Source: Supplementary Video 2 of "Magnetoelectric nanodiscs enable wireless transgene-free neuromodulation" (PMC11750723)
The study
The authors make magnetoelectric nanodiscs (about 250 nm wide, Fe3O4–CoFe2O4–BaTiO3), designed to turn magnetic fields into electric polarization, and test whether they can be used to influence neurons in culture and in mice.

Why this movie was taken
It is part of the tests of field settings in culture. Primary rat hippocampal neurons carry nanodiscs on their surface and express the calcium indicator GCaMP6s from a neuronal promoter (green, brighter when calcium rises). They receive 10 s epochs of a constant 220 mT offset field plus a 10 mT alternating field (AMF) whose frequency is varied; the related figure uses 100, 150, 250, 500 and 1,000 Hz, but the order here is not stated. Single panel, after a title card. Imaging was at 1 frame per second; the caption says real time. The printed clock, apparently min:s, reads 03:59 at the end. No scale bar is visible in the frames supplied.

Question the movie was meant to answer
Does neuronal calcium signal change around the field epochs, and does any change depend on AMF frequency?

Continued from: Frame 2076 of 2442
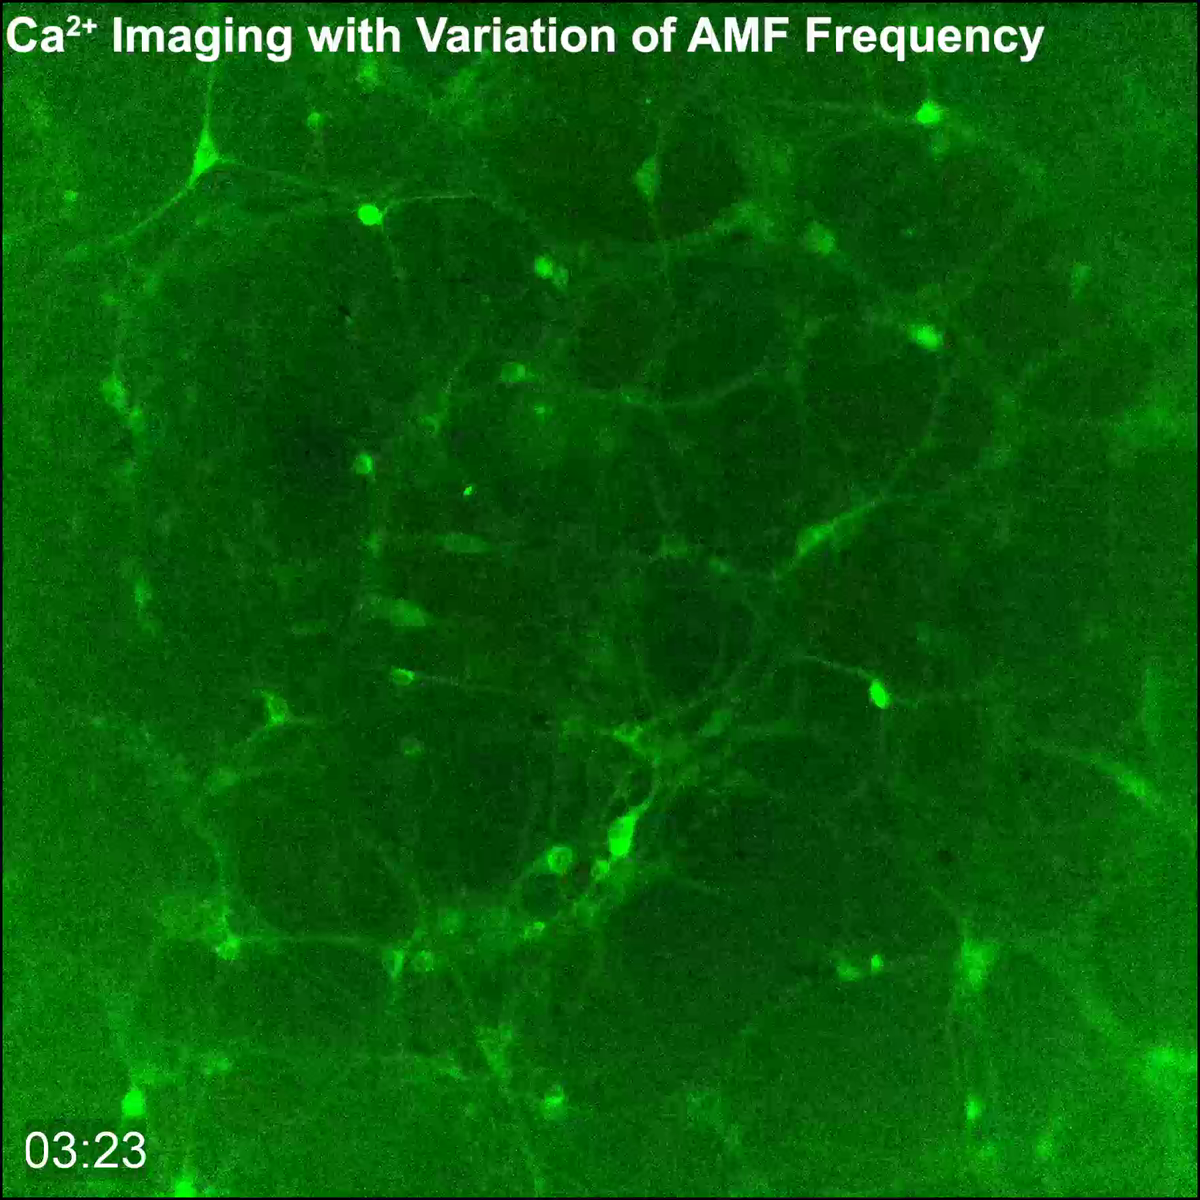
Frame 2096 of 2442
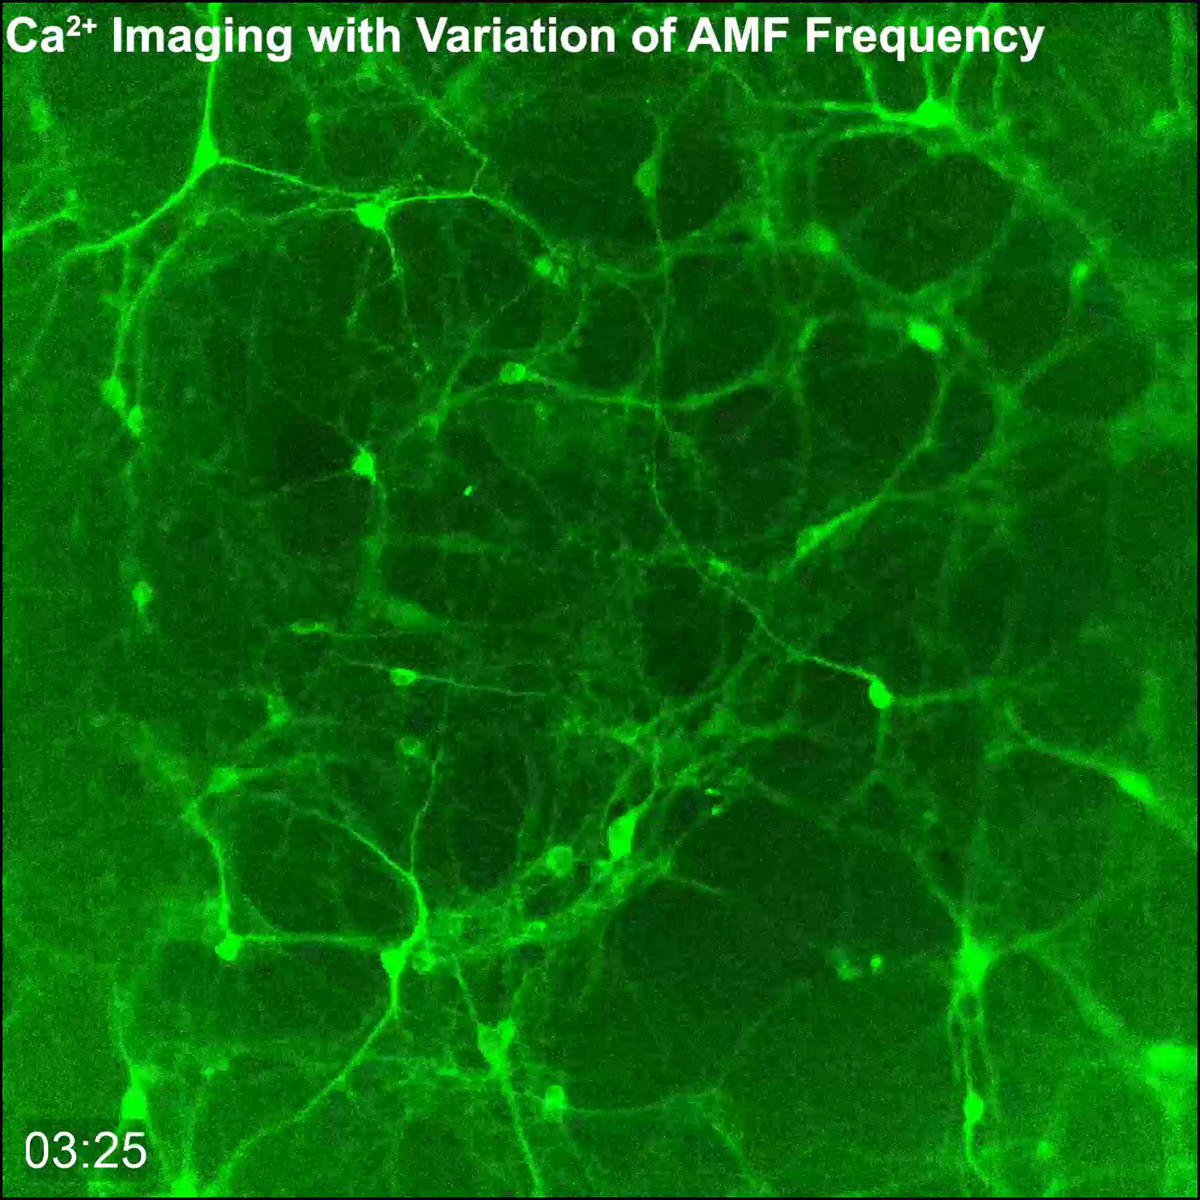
The network discharges broadly again, building in two steps, though far less intensely than the first time. At 03:24 calcium rises in the upper-left neuron and in the lower-bundle cell, whose dendrites and long descending process fill. By 03:25 GCaMP6s reports much more in the upper-right cell's branches, the multipolar neuron at the lower right, the neuron just below the lower-bundle cell and the mesh among the central neurons. About half of the processes lit by the first discharge light up again, with roughly a third of its average gain, and several of the rounded central neurons brighten only modestly. Continued growth suggests sustained firing, with recurrent excitation again outrunning its brakes for a moment.

The waves at 03:18 and 03:20 may have been a prelude: the first discharge also began six seconds after a smaller burst, this one four seconds after. That suggests the network's own burst clustering sets the timing. Slow recovery of vesicle stores or inhibition may limit this repeat's size.

No field is marked; the 1,000 Hz field ended at 03:20, so cycle-by-cycle drive does not fit. Delayed build-up is possible, but frequency, accumulated exposure and elapsed time remain confounded.

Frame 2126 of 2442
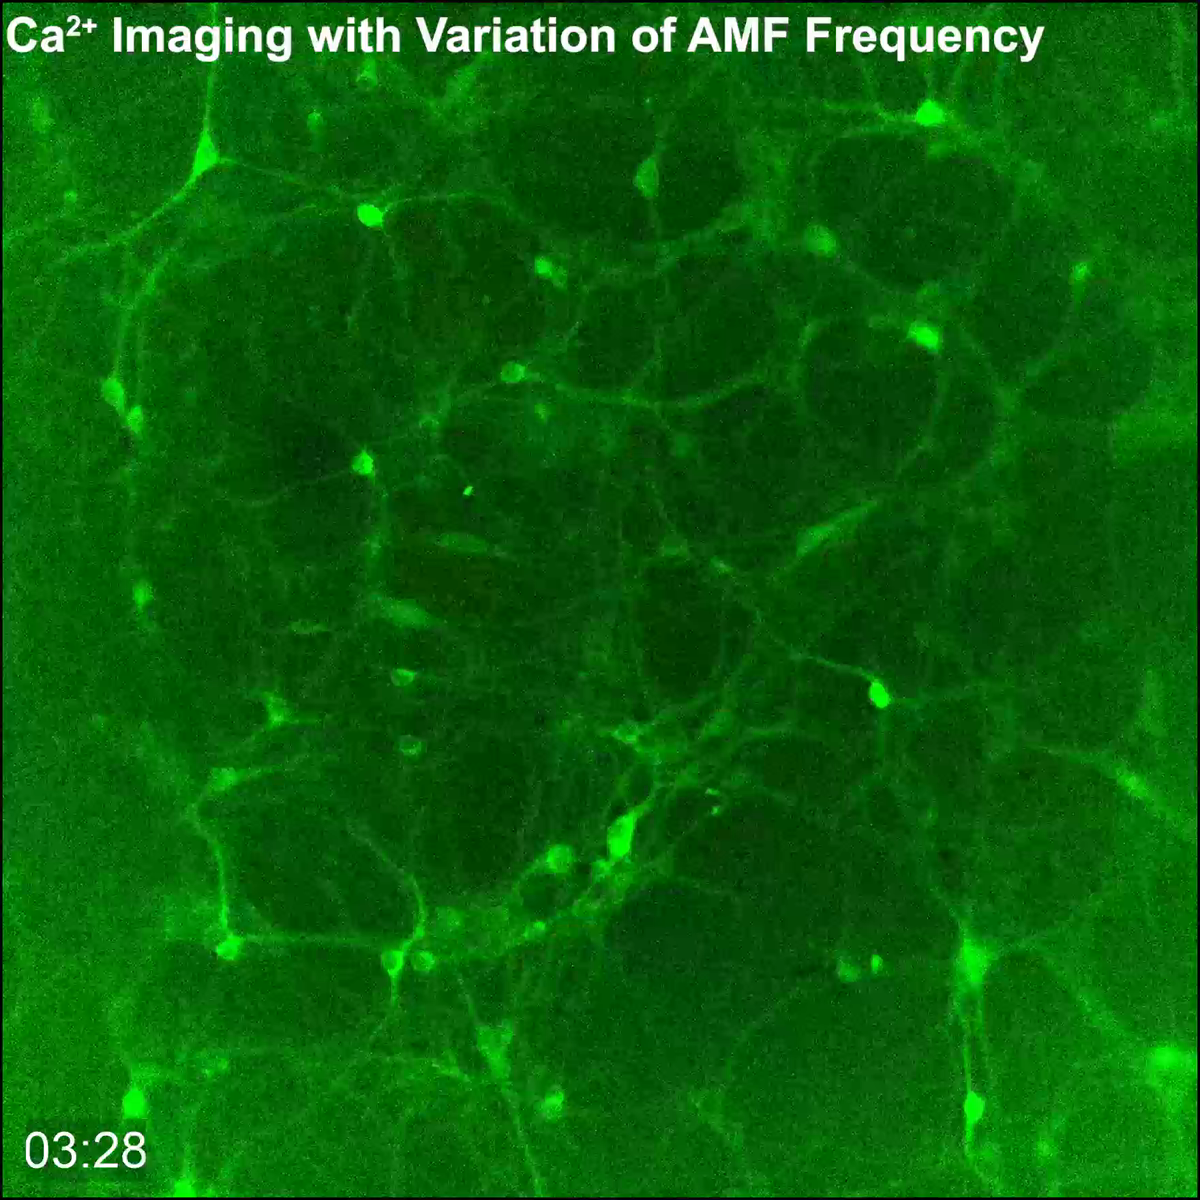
The network stops its second discharge sooner than its first and clears the calcium. GCaMP6s held its peak for about two seconds last time, but now it already falls at 03:26, one second after the 03:25 high, and keeps falling to 03:28 with no renewed burst. The weaker, shorter event fits synaptic vesicles that had not fully refilled, or stronger inhibition, since the first discharge.

The lower-bundle cell shows the clearance order within one neuron: its thin distal branches and long descending process fade first, the thick dendrite near the soma lasts longer, and by 03:28 the body has a bright rim and dimmer middle. The fine central mesh has mostly emptied, while the upper-left neuron's rounded neighbour and the neuron right of centre still hold calcium in their bodies.

Pumps and exchangers therefore still work after two large loads, which argues against cumulative membrane damage. No field is marked, so the trigger remains unresolved.

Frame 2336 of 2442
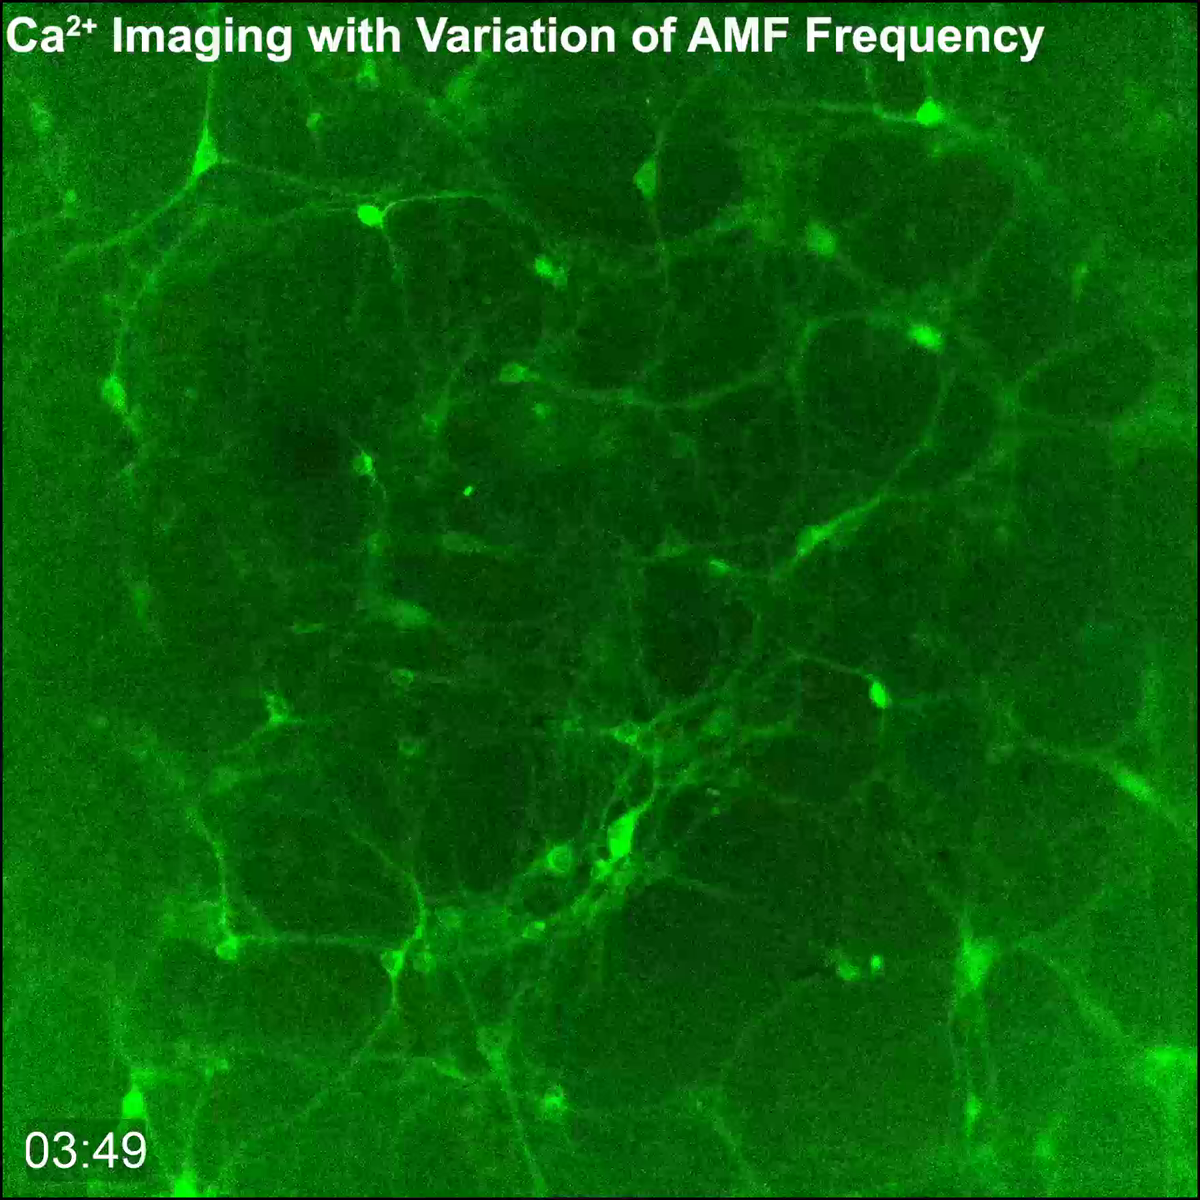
The network keeps bursting every few seconds with no field marked, and the cast changes from burst to burst. At 03:31–03:32 GCaMP6s rises again in the lower-bundle cell, whose upper branches and long descending process refill, then fades to a quiet culture by 03:38. At 03:39 a larger burst fills the triangular upper-left neuron and its long branches, its rounded neighbour, and the elongated neuron right of centre with its process, while the lower-bundle cell stays nearly silent. What lingers at 03:42, including the neuron right of centre with its thin process, is this burst clearing. At 03:46 the lower-bundle cell returns while the triangular neuron sits out, and a further rise begins at 03:49.

This alternation suggests at least two partly separate groups of cells that share some members. Spike-driven afterhyperpolarization or synaptic depression in the group that has just fired may let the other lead next.

Gaps between bursts are about eight, seven and three seconds, against a largely quiet first two minutes. That fits raised excitability outlasting the 1,000 Hz field by almost 30 seconds, but spontaneous drift in network state would look the same without an unexposed control.

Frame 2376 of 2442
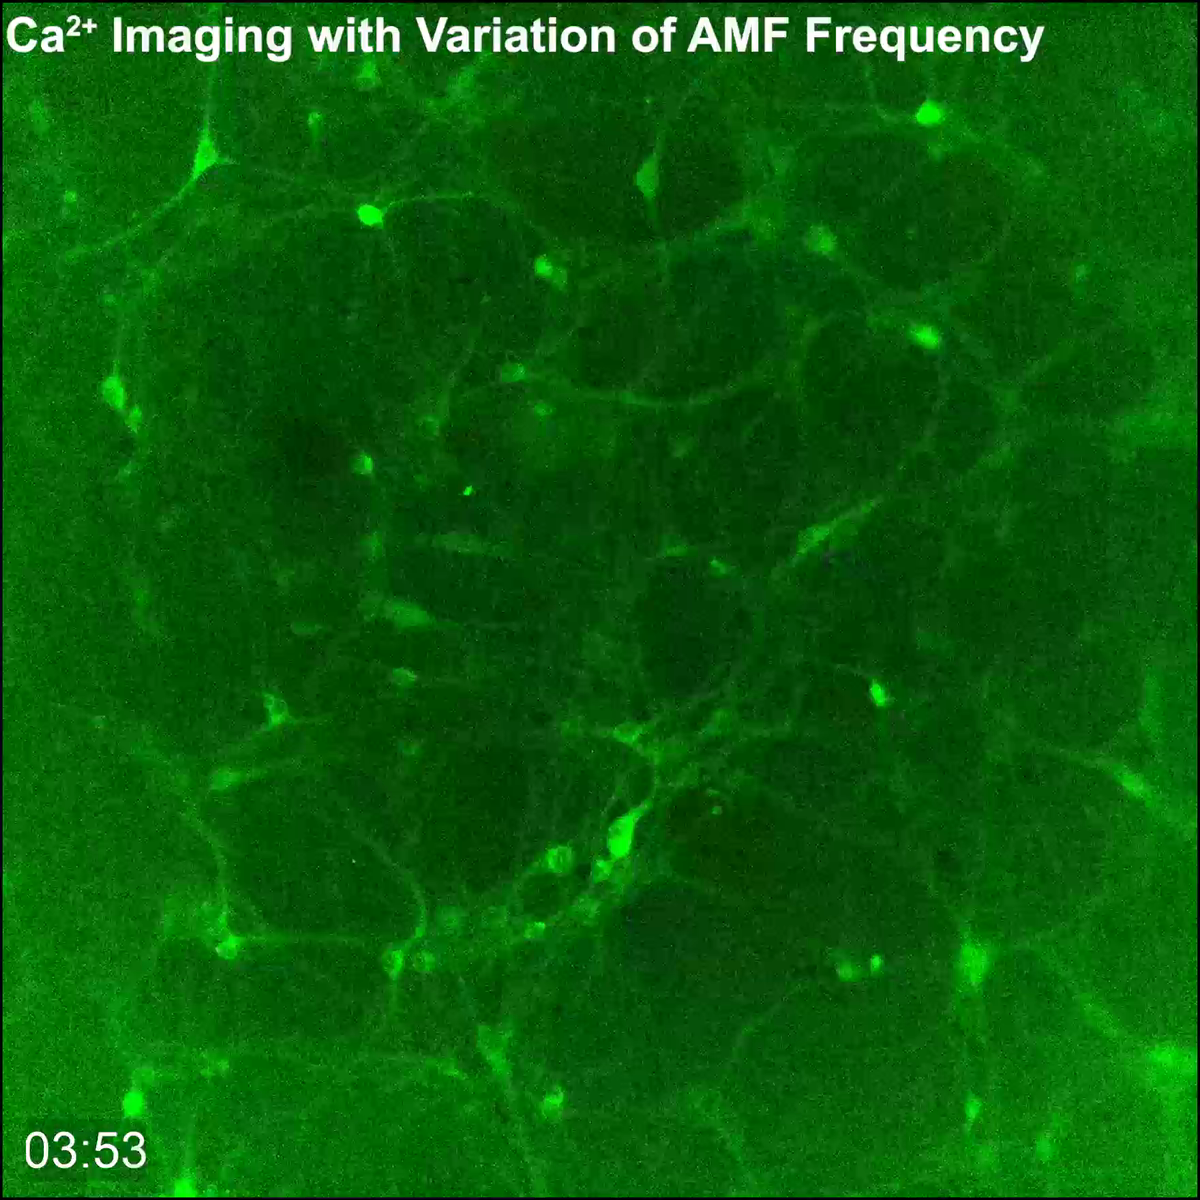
The network escalates again: the rise at 03:49 was the first step of a third broad discharge. By 03:50 GCaMP6s has climbed further in the lower-bundle cell, the neuron below it, the upper-right cell and the upper-left neuron's rounded neighbour, and calcium reaches the central mesh and cells along the left edge. About a third of the processes lit by the first discharge take part. One rounded central cell beside the tapered neuron fires strongly, but others largely keep their rims, and the triangular upper-left neuron joins only weakly.

Firing probably stops within about a second: signal falls at 03:51, and by 03:53 most thin processes have emptied, though several somata still hold calcium.

The largest peaks come at about 02:57, 03:25 and 03:50, but smaller bursts at irregular gaps fill the time between, and each large event is weaker than the last. This looks more like a graded series of bursts than a clean 25-second rhythm; rat hippocampal cultures are known to burst spontaneously over a broad range of sizes [PMC1857824]. The 500 and 1,000 Hz fields might still have tipped the culture into this state, but drift remains possible.

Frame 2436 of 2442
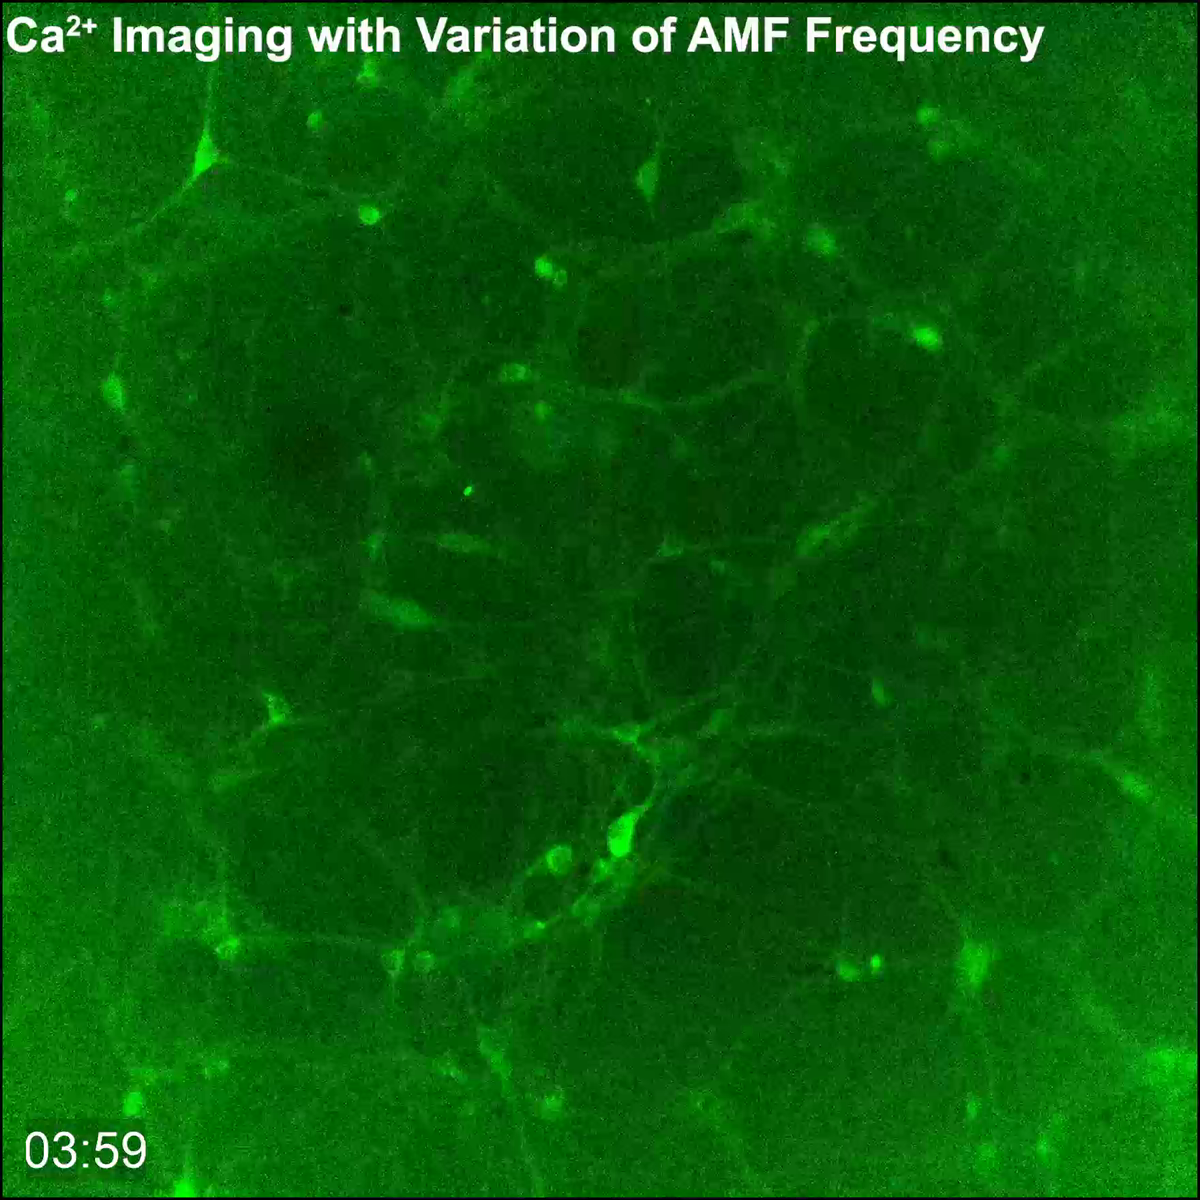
The neurons finish the recording by clearing calcium from the third discharge, and no new burst starts in any second from 03:54 to 03:59. The upper-left neuron's rounded neighbour, the upper-right cell, the neuron right of centre and a small cell at the left still carry a load at first. GCaMP6s fades in them over the next four or five seconds, and the left-hand cell returns to a dim resting level. Their thin processes had largely emptied first, as after earlier discharges. The tapered central neuron is bright again at its usual level, as before any field.

The network is thus still able to reset after three discharges, with no sign of calcium overload. In this culture, two bursts came in the first 162 seconds and then about eleven in the next 67, starting just after the 500 Hz epoch and mostly outside any field. That fits a delayed rise in excitability, possibly nanodisc-driven, but ascending order, accumulated exposure and spontaneous drift remain confounded. Randomized frequencies and particle-free controls would be needed to separate them.

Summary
The rat hippocampal neurons form a synaptically coupled network in which spikes open calcium channels and recurrent excitation probably ignites shared bursts. GCaMP6s reports the resulting calcium, which pumps and exchangers then clear over seconds. The nanodiscs are meant to add a local electric push that brings membranes nearer threshold.

A scattered subset of neurons bursts at 00:00–00:01, before any field. During 100 Hz (00:30–00:40) only two cells fire, at 00:35; 150 Hz (01:10–01:20) and 250 Hz (01:50–02:00) pass in silence. The network bursts at 02:07. During 500 Hz (02:30–02:40) one small cell fires at 02:35. Then bursts crowd together: 02:43, 02:50, a culture-wide discharge at 02:56–02:58, and 03:06. During 1,000 Hz (03:10–03:20) the network is quiet until a burst at 03:18. More follow at 03:20, 03:24–03:25, 03:31, 03:39, 03:46 and 03:49–03:50. Calcium clears each time, fine processes before cell bodies, and the culture is quiet by 03:59.

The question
Partly. Calcium activity does change around some epochs: the network is hardly recruited at 100–250 Hz (frames 366–1296), and bursts far more often after 500 Hz (1676, 1796, 1816) and 1,000 Hz (2096, 2336, 2376). Two network bursts occur in the first 162 s and about eleven in the next 67 s. Most start with no field on. The burst at 03:18, eight seconds into 1,000 Hz, is the only network burst to start clearly within an epoch, so cycle-by-cycle drive is poorly supported; delayed excitability fits better.

Frequency dependence is suggested but not shown. Frequencies rose in order, once each, in one culture, so accumulated exposure and drift are confounded, and the burst before any field (frame 56) shows that spontaneous activity exists. Silence at 150 Hz is not general: in Supplementary Video 1, another nanodisc-bearing culture lit up about 12, 8 and 5 s after the onset of three 10 s epochs at 150 Hz, the first after its field had ended. In Supplementary Video 3 the first four 2 s epochs at 150 Hz were each followed by a burst within about 4 s, the next three by none, with other bursts between epochs. The videos examined show no particle-free culture.

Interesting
1. Bursts after 500 Hz come at irregular gaps of about 2–12 s and vary in size. The largest, at 02:57, lights nearly everything; those at 03:25 and 03:50 light about half and a third of the same processes. Weaker repeats could reflect incomplete vesicle recovery, or simply the broad spread of spontaneous burst sizes known in such cultures [PMC1857824]. Confidence is high for the sizes, low for the cause. Long recordings without field, with and without nanodiscs, would test it.

2. The cast alternates. The triangular upper-left neuron fires at 03:39 while the lower-bundle cell is nearly silent, and at 03:31 and 03:46 the reverse happens. Two partly separate groups may take turns as one recovers. Confidence is moderate for the pattern, low for the cause. Faster imaging and paired patch recording would show who leads and who is connected.

3. The tapered central neuron stays bright and sits out ordinary bursts, yet brightens to the display's ceiling in the first discharge and a little in the later ones. It may carry excess sensor, hold chronically high calcium or need unusually strong input; saturation hides the size of its response. Confidence is high that it can respond, low on why it is bright. A ratiometric or lower-affinity sensor, patch recording and a viability dye would help.

